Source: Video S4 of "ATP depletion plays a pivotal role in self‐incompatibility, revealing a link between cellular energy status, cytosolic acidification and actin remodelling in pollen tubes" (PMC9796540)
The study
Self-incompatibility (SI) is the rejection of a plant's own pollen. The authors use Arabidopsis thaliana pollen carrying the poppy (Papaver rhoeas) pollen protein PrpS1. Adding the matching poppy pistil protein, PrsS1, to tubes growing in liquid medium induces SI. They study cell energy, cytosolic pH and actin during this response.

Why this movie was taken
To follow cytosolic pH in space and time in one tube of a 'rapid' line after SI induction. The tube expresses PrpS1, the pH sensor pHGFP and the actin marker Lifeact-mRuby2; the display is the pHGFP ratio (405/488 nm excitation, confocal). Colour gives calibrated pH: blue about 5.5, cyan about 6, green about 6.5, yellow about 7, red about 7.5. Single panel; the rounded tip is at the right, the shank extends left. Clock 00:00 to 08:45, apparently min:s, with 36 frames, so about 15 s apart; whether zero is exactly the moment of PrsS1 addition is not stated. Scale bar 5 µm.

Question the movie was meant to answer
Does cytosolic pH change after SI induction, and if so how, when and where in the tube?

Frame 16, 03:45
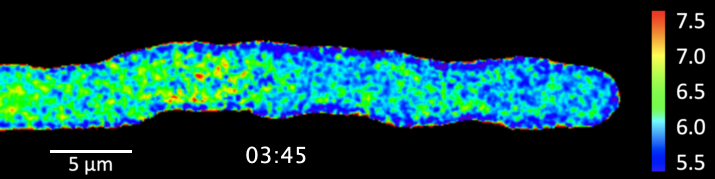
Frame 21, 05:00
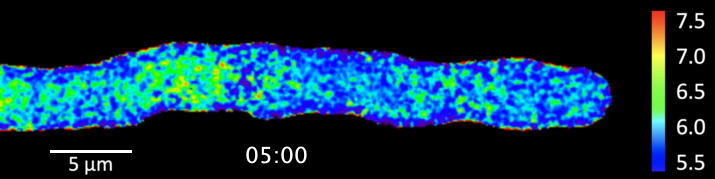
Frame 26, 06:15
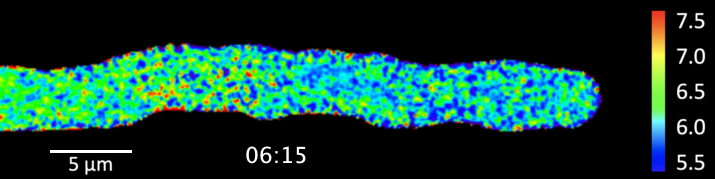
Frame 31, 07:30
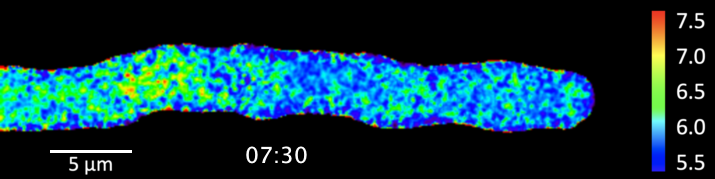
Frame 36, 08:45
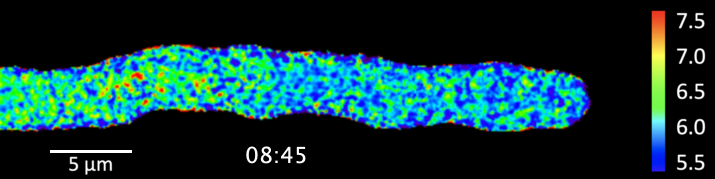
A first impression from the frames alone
Delayed graded shortening of the whole tube starts as pH nears its plateau. Seen: after standing nearly still until about 02:45, the apex moves back about 2 µm by 08:45, fastest around 04:00-06:00 and slower at the end. Outline landmarks move back too, more so the nearer they lie to the tip, and the dome stays rounded. The contraction lags the half-fall in pH by about a minute. Established: the pollen tube wall is elastically stretched by turgor. Inference: loss of ions and water through the plasma membrane, possibly from depolarisation as H⁺ pumping fails, would let the wall recoil. This would be a mechanical phase of SI distinct from arrest and acidification, and the background does not mention it. Slack or stage drift could add a uniform shift but not a graded one.

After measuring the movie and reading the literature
Rejected pollen tube shrinks after it acidifies
In one filmed pollen tube given the self-rejection signal, the tube did not just stop but, after its interior turned acid, slowly shortened by about 4-5%, possibly through loss of water and internal pressure, which was not tested.

What is missing comes first. Nothing here measured turgor, stained the wall or fixed the frame with beads, and no matched medium-only or compatible control movie exists. Cause and mechanism are untested, and all calls are spent.

What is seen is firm for one tube. A self-incompatible tube is expected to stop; this one stops and then gets shorter. The apex holds until about 03:00, then goes back 2.2 µm by 08:45, fastest near 05:00. Bulges and necks behind it move back too, about 15 px at x=135, 24 at x=400 and 33 at x=532, similarly on both edges. That is 4-5% shortening, on top of some movement at the base. It is uneven, and narrowing is less secure than shortening. The length change survives four mask thresholds. Retraction starts about a minute after the shank is half acidified, as the tip reaches about pH 5.9, which matches the first reader.

The sensor shows only cytosol. Yet the late outline cannot be fitted inside the early one: 4.6 px protrudes, against 1.6 px in the null. Unless a gap existed, the wall moved too. Elastic recoil after loss of water and turgor is my preferred inference, at about 55%. The authors' lack of propidium iodide staining for 30 min makes rupture unlikely.

The suggested cause is weaker. One ATP-depleted tube acidifies from pH 6.57 to 6.03 without visible shortening, but it has no same-tube baseline before 4 min. One PIPES-buffered tube given PrsS1 shortens about 0.5% in 6 min, in a medium that itself stops growth. Both are read by eye and neither settles whether acidification is needed or enough.

Repetition is partial. The tip retracts in 2 of 2 SI movies; graded shortening is shown in 1 of 2. In the actin movie the setback is about 0.8 µm and comes mostly at 1-2.5 min, before foci. This speaks against actin collapse as the motor, and also against a fixed delayed phase. The growing tube only advances, and the ATP-depletion movie is too short.

In the text I searched, the paper does not describe shrinkage. Fig. 7b shows its start at 4 min with the ROI box following the tip. Fig. 1 was not opened. The nearest paper I opened, PMC7178406, images the same system and has no such passage. Shrinkage on turgor loss is ordinary plant biology, so this is a new case of a known kind. One practical point follows for this tube: a fixed measuring box slides along it by up to 2 µm.

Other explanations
1. Whole-tube sliding, slackening, tilt, or an osmotic change from adding the PrsS1 solution or from evaporation: about 22%. For: the base moves 5-15 px; the upper edge at the left falls about 3 px while the lower edge stays; there is no fiducial in S4 and no matched medium or PrsS3 movie. Against: uniform drift cannot be graded; tilt does not reduce width; an instantaneous osmotic step would not wait 3 min. The PrsS3 tube in Fig. S2g keeps growing. An osmotic effect would be real shrinkage but not SI-specific.
2. Protoplast retraction inside a stationary wall: about 18%. For: the sensor marks only cytosol, and the tip region narrows. Against: rounded dome, bulges carried back intact, protrusion beyond the early outline. An initial gap of about 0.3 µm would rescue it.
3. Actin collapse pulling the tube: about 3%. In S1 most retraction precedes foci; foci then drift basally, most at mid-tube and least near the tip. Actin was not seen in S4.
4. Masking or bleaching artefact: about 2%. Excluded for length by the threshold test, not fully for width.

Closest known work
Nearest opened: PMC7178406 (keyword search within it), live imaging of the same PrpS-PrsS system in Arabidopsis pollen. Same: SI, arrest, actin. Different: no passage on tube retraction, shrinkage or turgor; only actin filaments shorten.
PMC9796540 (source, opened): same tube; the start of the retraction is visible in Fig. 7b but not described.
PMC13098185 (keyword search): ROS and energy failure in SI; no tube shrinkage passage found. Its reference list names Curtis & Wolpert 2004 on victorin-induced cell shrinkage without loss of membrane integrity (title only, not opened): same kind of event, other cell.
PMC11530775 (keyword search): review of acidification and Ca2+ in plant cell death; shrinkage only in that reference title.
PMC3695568 (keyword search): SI gives shorter tubes as a population, by inhibition, not retraction.
PMC7224221 (abstract opening only): aha mutants have lower proton and anion fluxes and cytosolic pH. PMC13017929 (snippet only): swelling of pear tubes in SI, the opposite sign.
Left as new: a measured shortening of one SI tube after arrest, about 4-5%, with time course. Searches covered open-access titles and abstracts only.

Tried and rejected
Thresholding artefact: rejected for length. Purely uniform drift: rejected by the gradient; a drift component cannot be removed without a fiducial. Protoplast-only retraction: disfavoured, not excluded. Actin pulling: S1 foci drift does not follow a tip gradient.

Measurements that went against the reading: S1 outline landmarks gave inconsistent shifts, some forward by 3-7 px, and the S1 mask failed at the lower left; S1 retraction is early; S4 strain is uneven and its base moves. S1's roughly 12% narrowing depends on intensity and is not used.

Controls: S3 shank displacements 0-6.5 px with no consistent sign while the apex advances 99 px, so the landmark method has errors of several px on low relief. S2: shank drifts up by about 2 px while the bead stays still; axial shifts up to 0.55 px, two values of -1.25 px and one failed match of -8.55 px. Figure comparisons were by eye.

Call budget is used up, so Fig. 1 and further tests could not be added at resubmission.

